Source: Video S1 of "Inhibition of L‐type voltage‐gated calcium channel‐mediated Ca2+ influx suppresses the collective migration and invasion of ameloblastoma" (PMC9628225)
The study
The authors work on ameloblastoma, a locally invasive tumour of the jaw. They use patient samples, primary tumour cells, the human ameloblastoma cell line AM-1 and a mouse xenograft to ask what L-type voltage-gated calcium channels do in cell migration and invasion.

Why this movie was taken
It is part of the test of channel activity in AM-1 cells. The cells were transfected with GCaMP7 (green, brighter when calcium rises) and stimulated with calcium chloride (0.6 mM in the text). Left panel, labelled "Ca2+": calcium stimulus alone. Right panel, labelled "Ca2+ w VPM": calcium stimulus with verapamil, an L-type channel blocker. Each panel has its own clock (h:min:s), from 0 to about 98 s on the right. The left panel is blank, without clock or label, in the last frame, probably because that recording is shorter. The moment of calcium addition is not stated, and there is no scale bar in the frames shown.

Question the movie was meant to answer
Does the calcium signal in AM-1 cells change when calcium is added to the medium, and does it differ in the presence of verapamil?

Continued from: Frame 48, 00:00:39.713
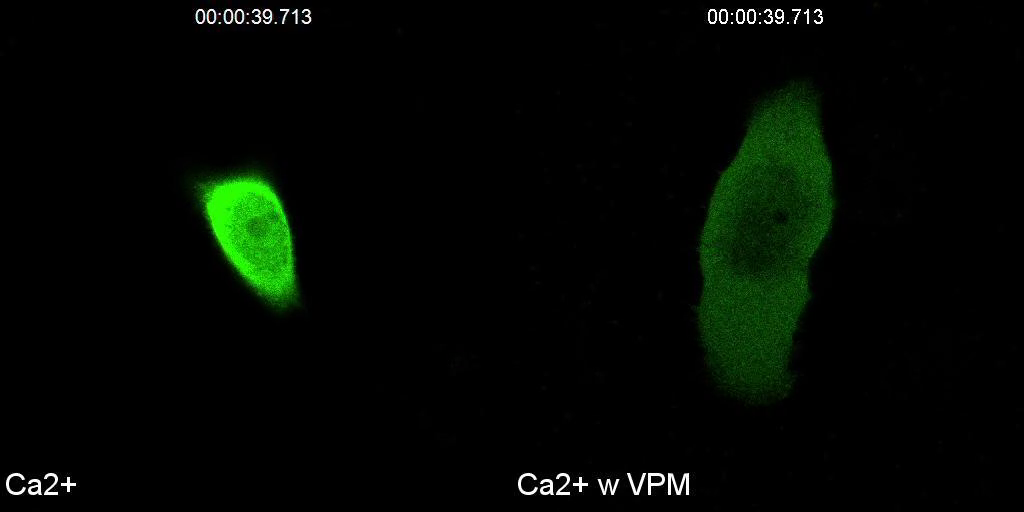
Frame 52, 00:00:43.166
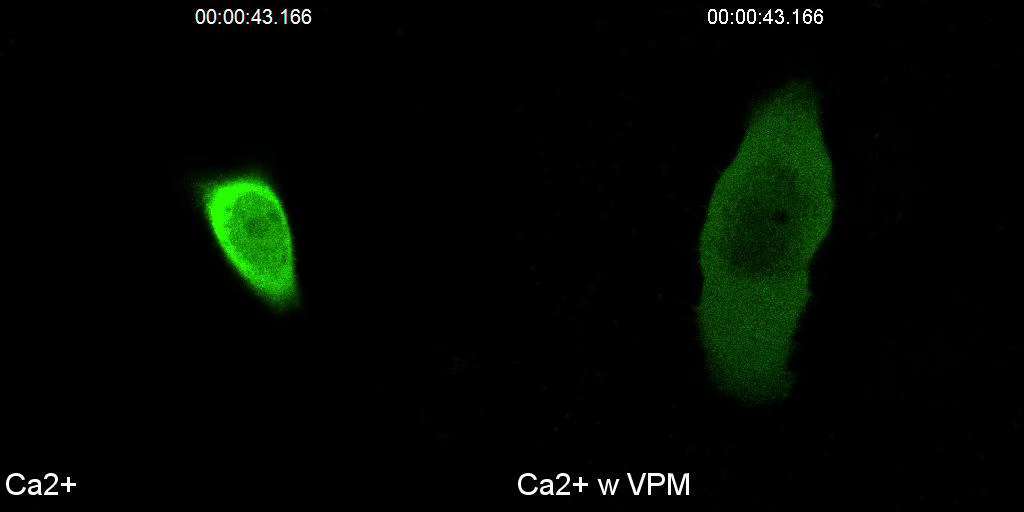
The unblocked AM-1 cell is now clearing calcium from its cytoplasm as well as its nucleus, which supports the recovery inferred earlier. Over 3.5 s, nucleoplasmic GCaMP7 falls by a further sixth or so. The near flank leaves saturation, the tapered end dims modestly, and the saturated zone shrinks toward the broad-end corner where the rise began. Both presumed nucleoli remain visible, so a large focus change is unlikely to explain this.

GCaMP7-type sensors generally release calcium within about a second, so the slower decline probably reflects pumps and exchangers working against residual supply and calcium coming off buffers. The sensor's high affinity would also keep it bright until calcium has fallen a long way. The corner's persistence could mean entry or ER release continues there, but thicker or sensor-rich cytoplasm would also stay saturated longest. Small dark spots emerging beside the nucleus there are probably sensor-excluding organelles unmasked by the dimming.

The verapamil cell shows no calcium rise, about 16 s after its counterpart's onset.

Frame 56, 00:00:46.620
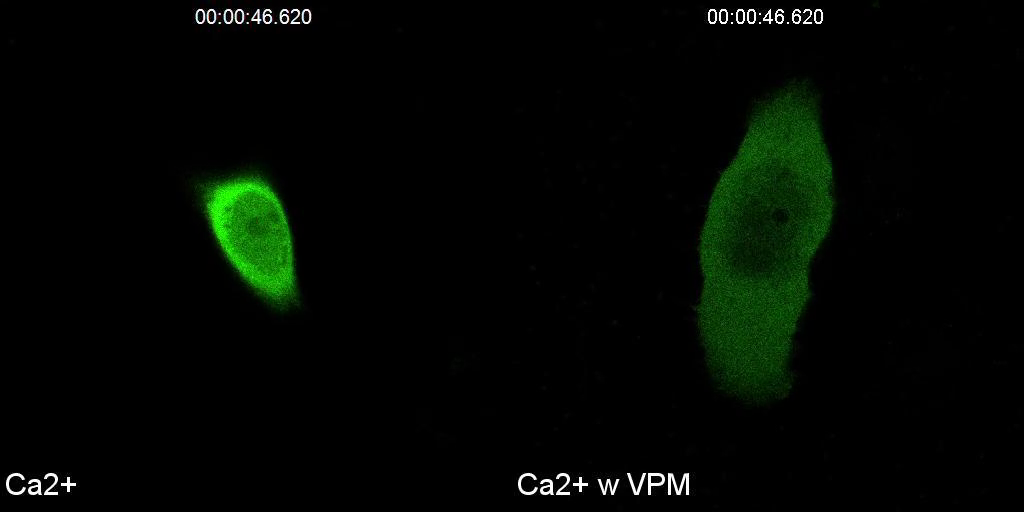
The unblocked AM-1 cell is still clearing calcium, and the recovery now reaches the broad-end corner where the surge began. Over 3.5 s, GCaMP7 there starts to drop out of saturation, leaving only a thin bright patch, while the flank, tapered end and nucleus dim a little further. Entry or ER release at the corner has therefore probably weakened well below its early strength, although a small residual supply could still be slowing the fall.

Nucleus and cytoplasm decline together without a new gradient, as expected if calcium exchanges freely through the nuclear pores while pumps and exchangers remove it from the cytosol. The nucleus remains dimmer, as it was at rest, which probably reflects less sensor there rather than lower calcium. The cell is still far brighter than at baseline about 20 s after onset, so recovery is incomplete, and no second surge has appeared.

The verapamil cell shows no calcium rise; its slightly sharper nucleolus is within focus variation.

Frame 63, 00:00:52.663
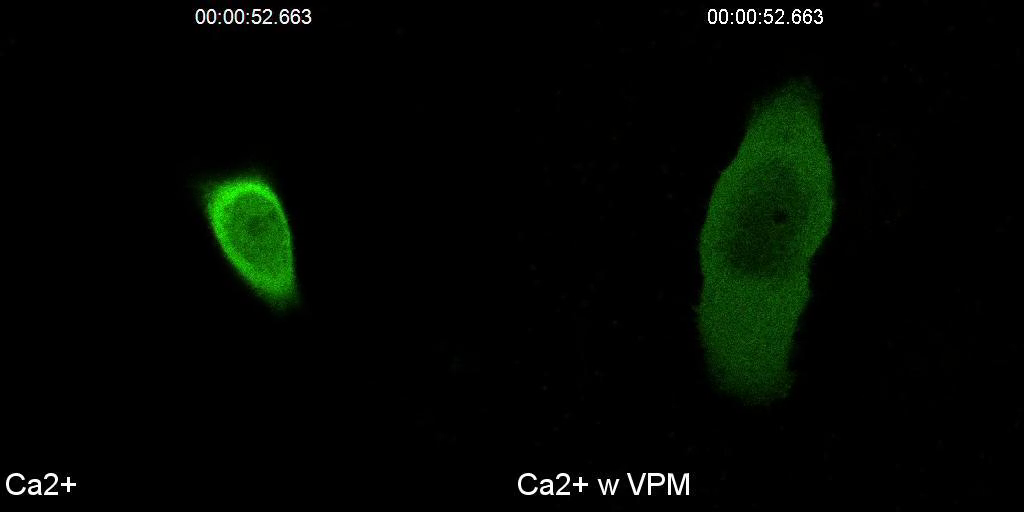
The unblocked AM-1 cell is still clearing calcium, slowly and without interruption, about 26 s after onset. Over six seconds, GCaMP7 in the broad end, near flank, tapered end and nucleus fades together, and almost no saturation remains. The cell took only about ten seconds to fill but stays well above its resting brightness, so pumps and exchangers are probably working against calcium coming off buffers, and perhaps a small continuing influx from the raised medium. Slight bleaching could add to the fading.

The brightest cytoplasm is now a crescent capping the nucleus at the broad end, no longer concentrated in the corner where the surge began. A strong source still active at that corner should have kept it brightest, so the leftover brightness more likely reflects thicker or sensor-rich cytoplasm. This supports a source that has largely shut down, whether channels or ER.

The verapamil cell still shows no calcium rise, so the contrast holds, though only between two single cells.

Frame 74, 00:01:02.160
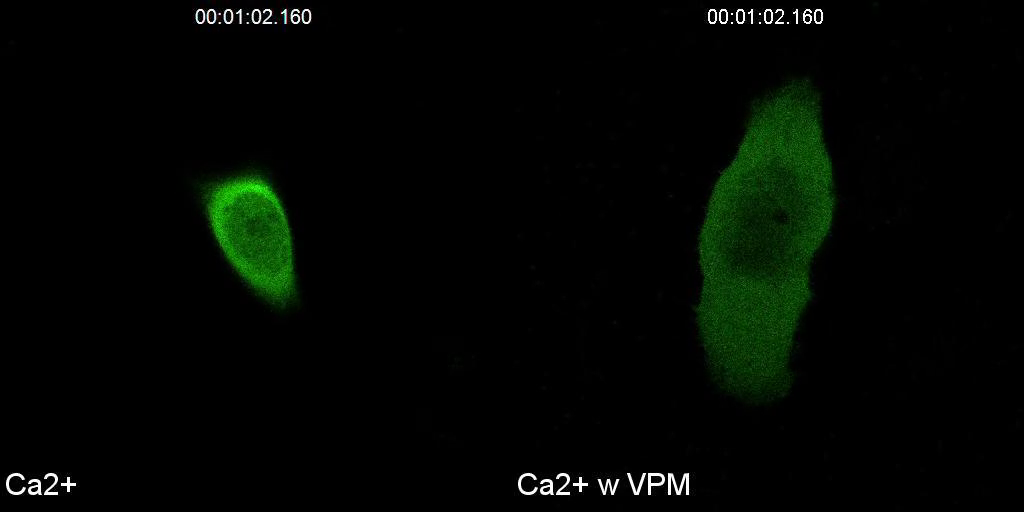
The unblocked AM-1 cell is in the slow part of its recovery, about 35 s after onset. GCaMP7 fades by about 15% in cytoplasm and nucleus over 9.5 s, a somewhat slower rate than in the preceding six seconds, and the cell remains clearly above its resting brightness. Clearance generally slows as calcium falls and pumps and exchangers become less occupied. Here it may also be offset by residual influx from the raised medium, or by mitochondria returning calcium taken up during the surge, which these frames cannot distinguish.

Nucleus and cytoplasm keep nearly the same contrast, so their calcium is probably equilibrated, and the crescent at the broad end fades without a new hotspot. No second surge appears; repeated ER release often produces oscillations in other cells, but their absence so far does not exclude a single release.

The verapamil cell stays near baseline, making a merely delayed response still less likely.

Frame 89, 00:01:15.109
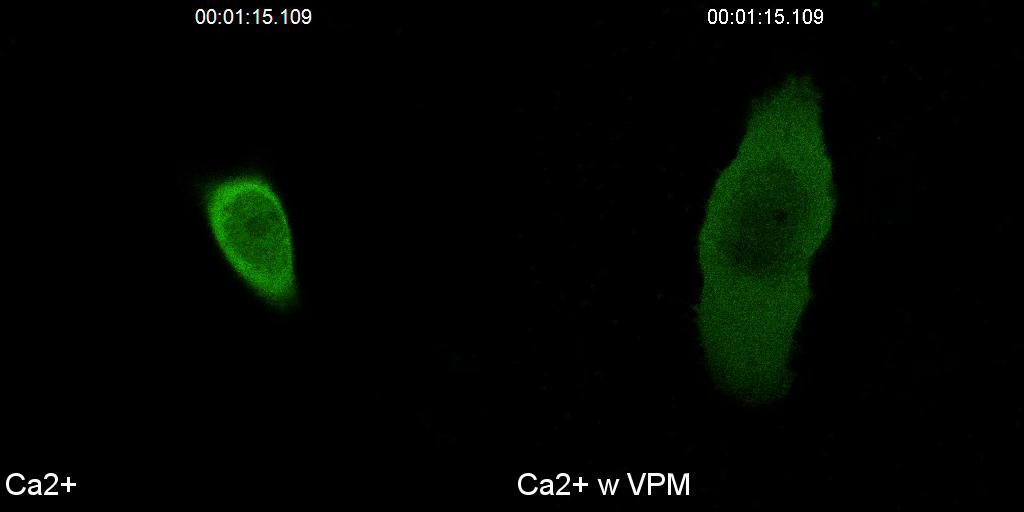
The unblocked AM-1 cell is still clearing calcium, gradually and without a second surge, about 49 s after onset. Over 13 s, GCaMP7 fades a little in cytoplasm and nucleus but remains above its resting level, so removal probably only slightly exceeds residual influx and calcium coming off buffers or out of mitochondria.

The crescent capping the nucleus loses most of its extra brightness, leaving the cytoplasm more even from broad to tapered end. My earlier explanation, thicker or sensor-rich cytoplasm, is therefore probably incomplete, since such a region should have stayed proportionally brighter. Some calcium may have lingered there, perhaps from weak local release or entry that has since declined, although the darker presumed nucleolus allows a small focus shift.

The verapamil cell also dims very slightly without any preceding rise, which suggests that bleaching contributes to the fading in both cells. It still shows no surge, consistent with L-type involvement but not proof from one cell per condition.

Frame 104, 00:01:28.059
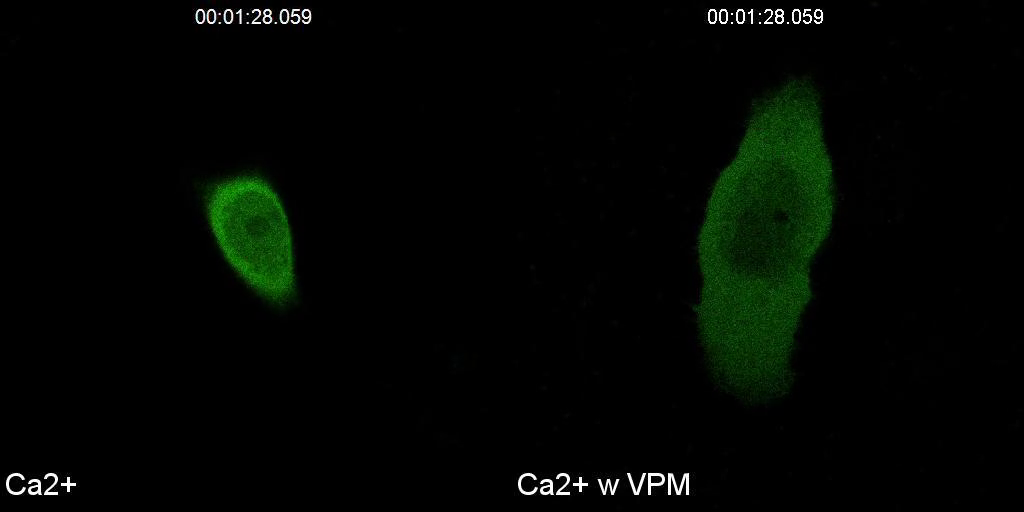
The unblocked AM-1 cell is in the last, slow part of its recovery, about 61 s after the surge began. GCaMP7 fades slightly in cytoplasm and nucleus over 13 s, with no second surge. Removal by pumps and exchangers therefore probably almost matches residual influx and calcium returning from buffers or mitochondria, and bleaching may account for some of the small loss. Nucleus and cytoplasm again fade together, as expected if their calcium is equilibrated. The presumed nucleolus stands out more sharply as its surroundings dim, which suggests a slight focus shift, not a nuclear calcium change.

If external calcium is still raised, the single transient means that high outside calcium alone does not sustain strong entry. Channel inactivation, or a one-time ER release, would fit equally well.

The verapamil cell shows no rise in either compartment. Its silence now spans the other cell's whole rise and most of its recovery, making delay an increasingly poor explanation, though differing responsiveness between the two cells remains possible.

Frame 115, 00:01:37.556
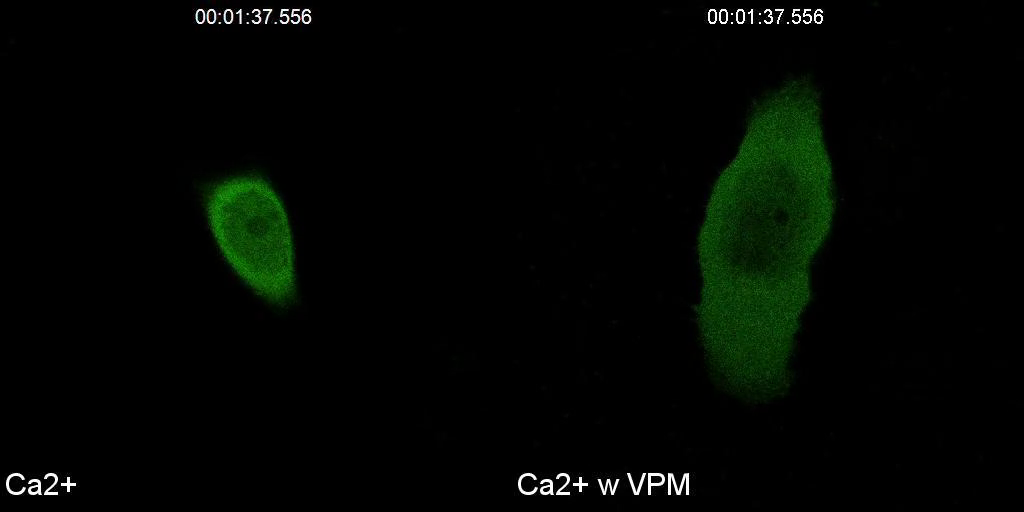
The unblocked AM-1 cell is still recovering, very slowly, about 71 s after its surge began: over 9.5 s, GCaMP7 in cytoplasm and nucleus fades by a further 6–7%, a small but continuous drift, with no new hotspot or second surge. Calcium removal therefore probably still runs slightly ahead of influx and release from internal buffers or stores. The cytoplasm is now only some 5–10% brighter than just before the surge, the nucleus about a quarter brighter; some calcium may remain raised, but the optical section has shifted since then, so a full return to rest cannot be excluded.

The verapamil cell stays flat in both compartments, which makes bleaching alone a weaker explanation for its counterpart's fading, although the two recordings are separate. Its slightly softer nucleolus is within focus variation. Over this period, the two cells differ in having had one transient or none. That fits L-type channels supplying or triggering the surge, but single cells cannot rule out different responsiveness, and the movie does not separate direct entry from ER release.

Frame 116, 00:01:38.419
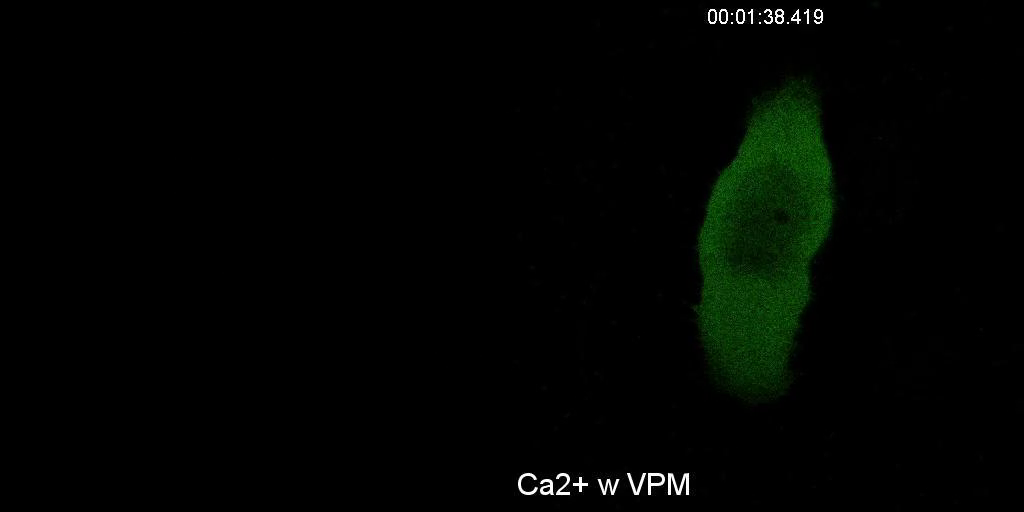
The verapamil-treated AM-1 cell ends its recording still holding calcium near rest: over this last 0.9 s, GCaMP7 shows no surge, wave or bright submembrane rim. Its nucleus looks slightly darker against the cytoplasm, but this is within the flicker and focus variation seen before. The unblocked cell's signal vanishes with its clock and label because that recording has ended, so the loss is neither calcium clearance nor cell death. When last seen, that cell was close to its pre-surge brightness in the cytoplasm and still drifting down.

My earlier argument against a delayed response assumed that calcium was added at similar clock times in both recordings, which the movie does not show. With that caveat, one cell had a single transient that began at one end and took over a minute to fade, and the blocked cell had none. This is consistent with L-type channels supplying or triggering the rise. More cells, and a test that the blocked cell can still respond, would be needed to establish it.

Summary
AM-1 cells keep cytosolic calcium far below that of the medium, so an opened channel or ER release can raise it quickly before pumps and exchangers restore it. Both cells first dimmed by 10–20%, probably through bleaching or photoswitching. From about 10 s the unblocked cell's cytoplasm brightened slowly, by about a quarter up to 25.9 s; this may be a small early calcium rise, but its optical section was drifting too.

Between 25.9 and 26.8 s, calcium surged in one corner of the unblocked cell's broad end. It spread across that end by 28 s in a slowing front, filled the nucleus from the source-facing side by about 33 s, and reached the tapered end last. The total signal peaked near 32 s and the tapered end near 36 s, though saturation hides the true height. Nucleus and cytoplasm then recovered, the nucleus first, ever more slowly. By 97.6 s the cytoplasm was within about 10% of its pre-surge brightness and still drifting down, without a second surge.

The verapamil cell's cytoplasm stepped up at 24–25 s, stayed up until 33 s and dropped back in one scan at 33.7 s. Its nucleus stayed flat and its outline changed and reversed, so this was probably focus. It showed no surge through 98.4 s.

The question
The movie answers this partly. Calcium did rise in the cell given calcium alone: compare 0 and 25.9 s with 26.8, 33.7 and 52.7 s. The verapamil cell had no comparable rise at those times or by 98.4 s. This difference is clear and fits L-type channels supplying or triggering the surge. The paper's matching movie of primary tumour cells shows the same contrast, again with one cell per condition. In other work, verapamil abolished depolarisation-evoked calcium signals in primary ameloblastoma cells (PMC9440535).

It does not establish the cause here: there is one cell per condition, the addition time is unstated, and the blocked cell is never shown to be able to respond. Its focus shift covers the very seconds of the other cell's surge and could hide a small rise. Direct entry and ER release are not separated, disturbance from adding solution could itself have stimulated the unblocked cell, and GCaMP sensors can themselves disturb L-type channel gating (PMC5904127).

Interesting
1. The surge began in one corner (26.8 s), not around the whole margin. In the primary-cell movie the rise also began locally, in a slender process. Channels may cluster at such protrusions, or ER release may start there. The local onset is clear; its cause is a guess. Faster, unsaturated imaging with a membrane-tethered sensor, L-type channel staining and ER depletion would test it.

2. Calcium filled the nucleus from the source-facing side, slightly behind the flank cytoplasm but ahead of the tapered end (27.6–33 s). It could reach calcium-dependent transcription, which this movie does not test; in ameloblastoma cells, overexpressing the L-type channel Cav1.2 raised nuclear NFATc1 (PMC9440535). Nuclear entry is fairly certain, though overlying cytoplasm may contribute. A nucleus-targeted sensor and confocal stacks would test entry; NFATc1 imaging would test a downstream effect.

3. The cell made one transient with a tail of more than a minute. Channel inactivation, a one-time ER release or mitochondrial calcium return could explain it. The time course is clear, the mechanism uncertain, and a shifted section leaves the end level uncertain. Repeated calcium pulses, calcium removal at the peak, and blocking mitochondrial uptake or ER pumps would help separate them.

